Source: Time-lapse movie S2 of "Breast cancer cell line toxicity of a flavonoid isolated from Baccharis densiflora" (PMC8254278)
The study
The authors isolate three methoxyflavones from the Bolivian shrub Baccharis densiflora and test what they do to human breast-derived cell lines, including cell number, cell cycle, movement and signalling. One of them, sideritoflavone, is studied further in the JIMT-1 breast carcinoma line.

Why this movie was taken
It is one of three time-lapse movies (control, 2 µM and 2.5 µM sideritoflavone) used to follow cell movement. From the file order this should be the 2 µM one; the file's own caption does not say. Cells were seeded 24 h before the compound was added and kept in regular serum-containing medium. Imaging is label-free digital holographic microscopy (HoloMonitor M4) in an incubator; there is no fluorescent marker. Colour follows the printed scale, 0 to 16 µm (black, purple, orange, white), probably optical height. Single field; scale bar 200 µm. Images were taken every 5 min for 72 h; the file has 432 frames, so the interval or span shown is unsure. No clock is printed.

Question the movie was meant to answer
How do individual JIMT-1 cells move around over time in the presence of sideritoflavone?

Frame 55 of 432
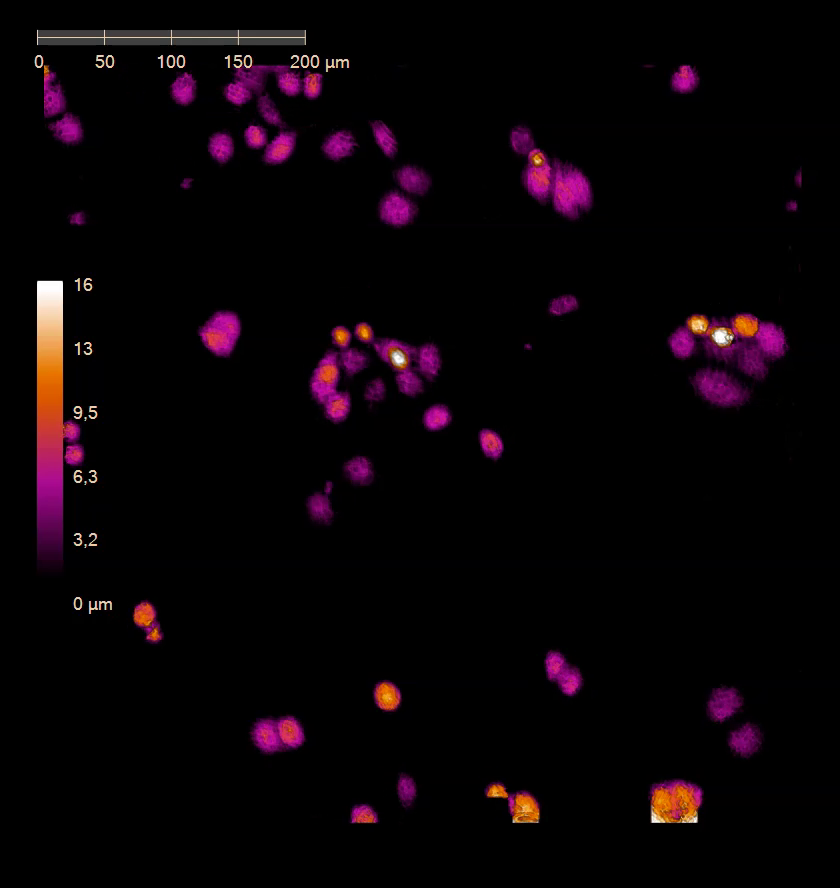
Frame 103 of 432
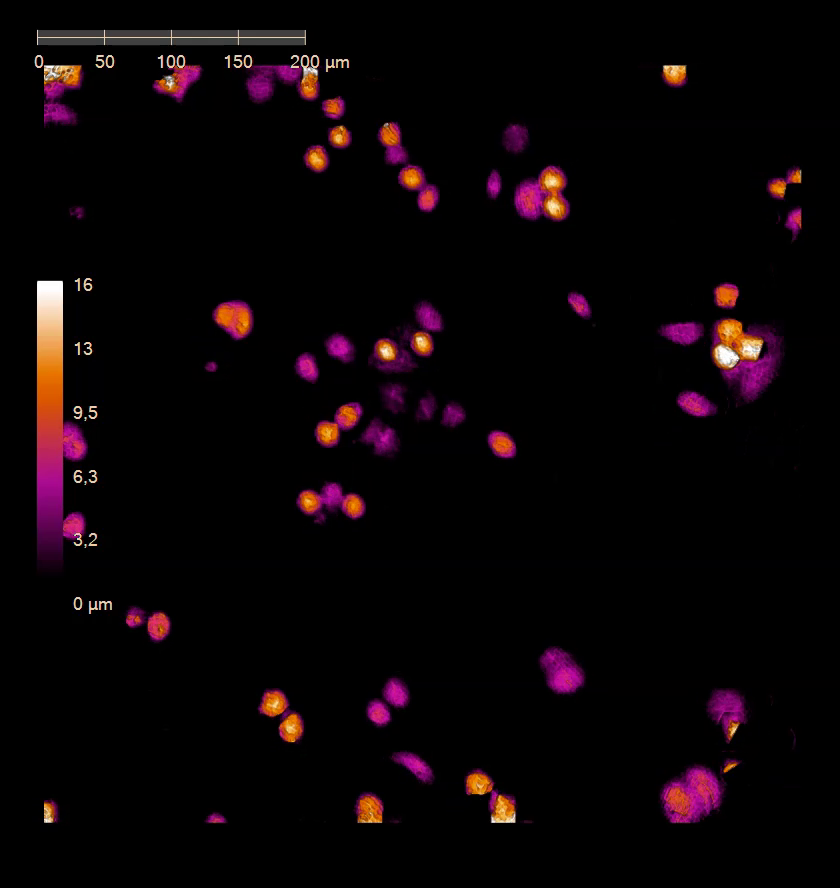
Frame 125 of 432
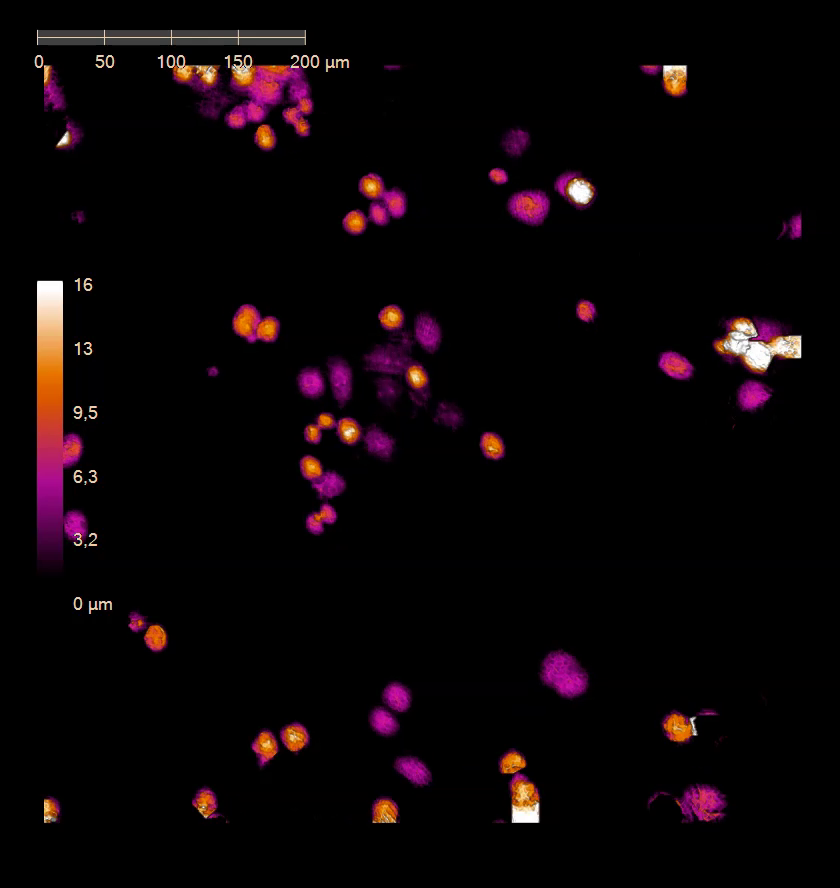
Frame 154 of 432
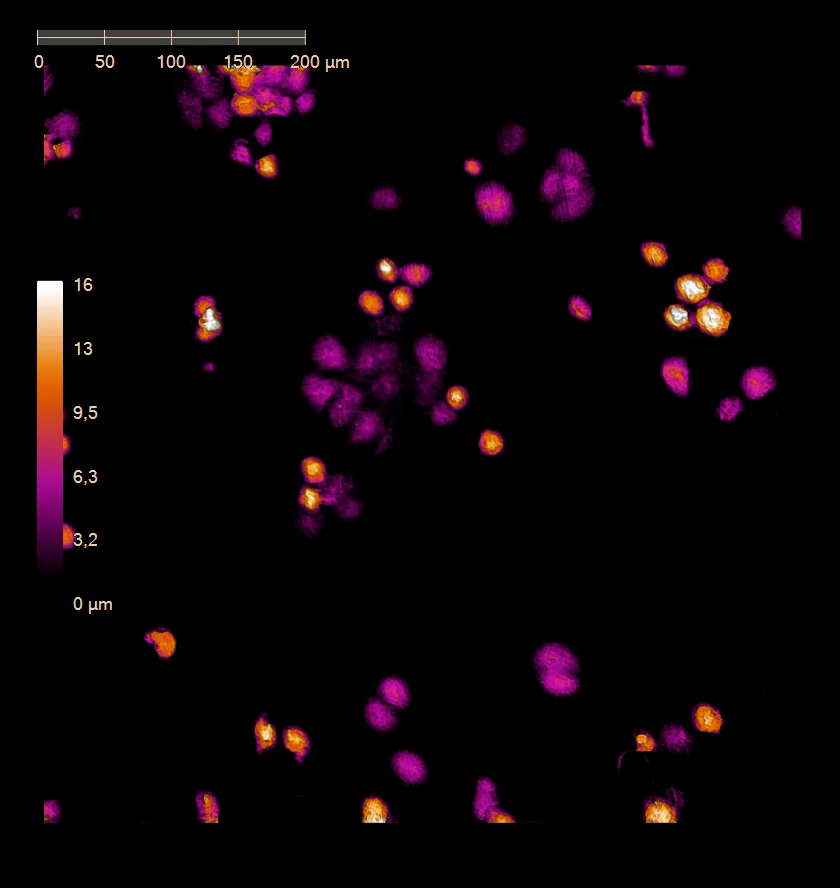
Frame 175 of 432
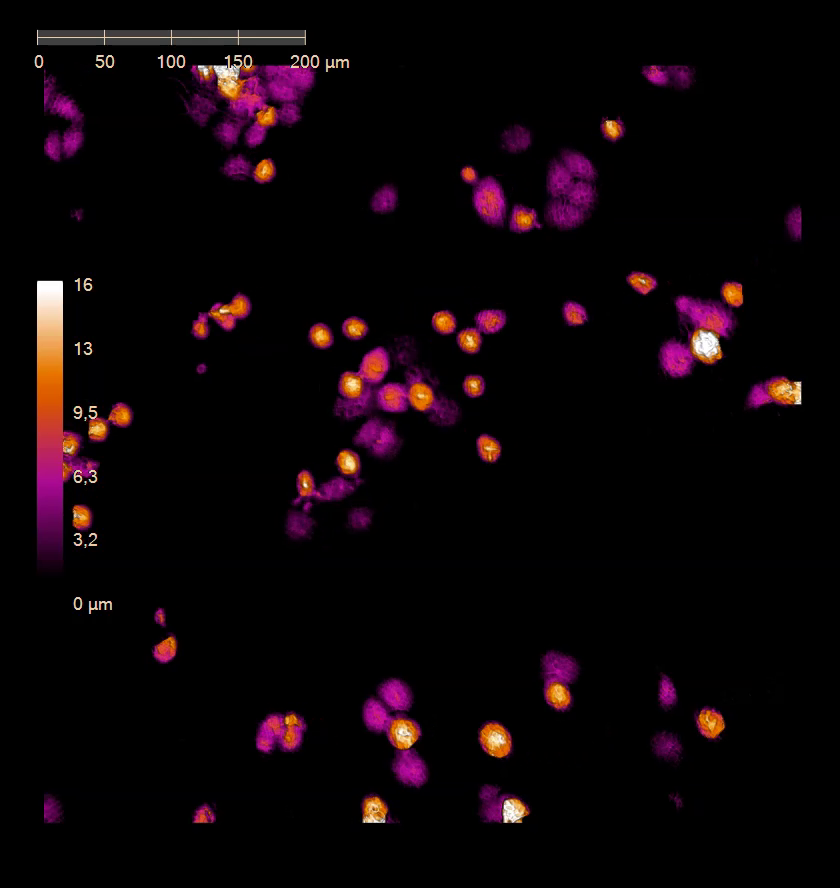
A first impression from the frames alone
A small satellite body circles a round cell through most of a turn, then swings back. Seen: the small dense body lies lower right of its host cell at frames 13-25, below it at 50, left at 74-111, upper left at 124-148, above at 161-175, upper right at 185-222 and right at 234. It is then above at 247-259 and left at 265-284. The order is one-way for about 220 frames and then reverses, while the pair stays roughly in place. Established: pairs of adhering cells can rotate persistently when their cortices or protrusions are polarised. Inference: cortical flow in the round host, or crawling by the small body (a tiny daughter, cytoplast or bleb), drives the circling. The notes never mention this pair.

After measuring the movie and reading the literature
Small body wanders around cell; another truly orbits
A speck that drifted onto a tumour cell moves around it in a way that a random wander can explain, but one small body in the other treated movie swings steadily round a large round cell for several turns and reverses direction three times.

What drives either pair is untested: there is no flow control, no nuclear or actin marker, and no faster sampling. The following is what can be seen.

The flagged pair exists and the listed positions are broadly right, but the story changes when every frame is read. The small body is not part of the cell it circles. It drifts in alone at frame 5, touches a flat, spread cell at frames 8-10, and that cell rounds up over the next 30 or so frames. The body then fades out several times, merges with the host at 151-155, and reappears above it, smaller and further away. It is probably one body throughout, but this is not proven.

Its angle has one net direction to about frame 230, returns, and then turns again. An ordinary angular random walk does this. Squared angular displacement grows linearly (exponent 0.97), successive steps are uncorrelated (-0.07), and neither the range (p = 0.25) nor the longest net turn (p = 0.21) stands out. Constant drives of 2.6 degrees per frame or more would have shown. A slow drift that reverses, as the reader proposed, would not, and a few hand-picked windows lean that way. So active circling is unsupported here, not refuted. A loosely stuck fragment jostled by heat or fluid is sufficient (inference). The host shrinks and is partly lost from the images at 318-372, but reappears as a bright round body at 380-428, so its death is not shown.

One other pair behaves as the reader imagined. In the presumed 2.5 µM movie, a large round cell carries a small knob at 17.6 ± 0.8 µm. During frames 1-103 it goes half a turn one way, 2.6 turns back, 3.8 forward and one back, with every step in each leg having the same sign (8/8, 27/27, 50/50, 17/17); step correlation is 0.89 and exponent 1.91. This shows that the measurement detects persistence. The random-walk test does not exclude steady local flow, and aliasing is possible. Host texture did not follow the knob and fitted a static host better, but that test had no positive control, so orbiting and rigid spinning are not separated.

Of four tall-small pairs confirmed by eye in the two treated movies, one circles persistently, one wanders and two only rock. Control absence is not established, so no drug effect can be claimed. Fig. 5 plots only accumulated distance and the text describes no such pairs. The nearest opened paper shows persistent rotation of whole epithelial colonies; what remains is one unequal pair with repeated reversals. Free beads, a nuclear dye, an actin marker and faster imaging would decide the cause.

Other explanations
1. Cortical flow or crawling drives the flagged body: about 15%. For: net order over frames 12-235. Against: no persistence beyond a random walk; but slow drift is not excluded.
2. Fluid movement or stage motion: about 30% as contributor in the flagged pair, where separation reaches 27 µm and suggests a tether; about 25% in the second pair, where legs of 17-50 frames and host net movement of only 13.8 µm argue against it. Not tested.
3. Different bodies replace each other in the flagged pair: about 20%. For: gaps 41-46 and 151-155, area drop and jump near 156. Against: gradual change elsewhere.
4. Tiny daughter or bleb of the host: excluded for the flagged pair, which forms by arrival at frames 5-10. Origin unknown in the second pair, which is already joined at frame 1.
5. Registration jitter (1.5-1.9 px): excluded as the cause of net turns, since angles are relative to the host.
6. Strobe aliasing in the second pair: about 10%. Speed passes smoothly through zero at reversals, but near-whole turns per frame would look alike.

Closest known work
Nearest opened: PMC9943890 (T84 colonies; passages). Same: persistent epithelial rotation, either sense. Differs: whole many-cell colonies. Left as new: one small body circling one much larger round cell, with three reversals, in one pair.
PMC5349612 (rolling HL-60; passages): rotation and tethers under imposed flow, over seconds.
PMC4490561 (apoptotic bodies on strings; passages): tethered small bodies; no circling in the passages read.
PMC8254278 (source): same movies, rotation not described.
PMC4686989 (model of confined coherent rotation; not opened, abstract only).
Rotation of two-cell doublets is known to me from memory only; searches 15, 22, 25 and 39 returned no paper on it to open, so priority is not tested properly.

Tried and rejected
First all-movie segmentation gave no output; a check lacked the third movie; rerun as checks. The pair finder makes mis-tracks (an edge ridge of one cell; ordinary neighbours in control), so only viewed pairs are interpreted. Hand-picked windows gave sign-flip p = 0.07-0.09 for the net turn in frames 12-235, 47-235 and 47-154, p = 0.058 for 285-313, and a step autocorrelation of 0.41 in 285-313, which lean towards persistence; the whole-track scan does not. Texture test inconclusive. Second-pair angles after frame 103 discarded because other cells collide. Slosh test against floaters not run.

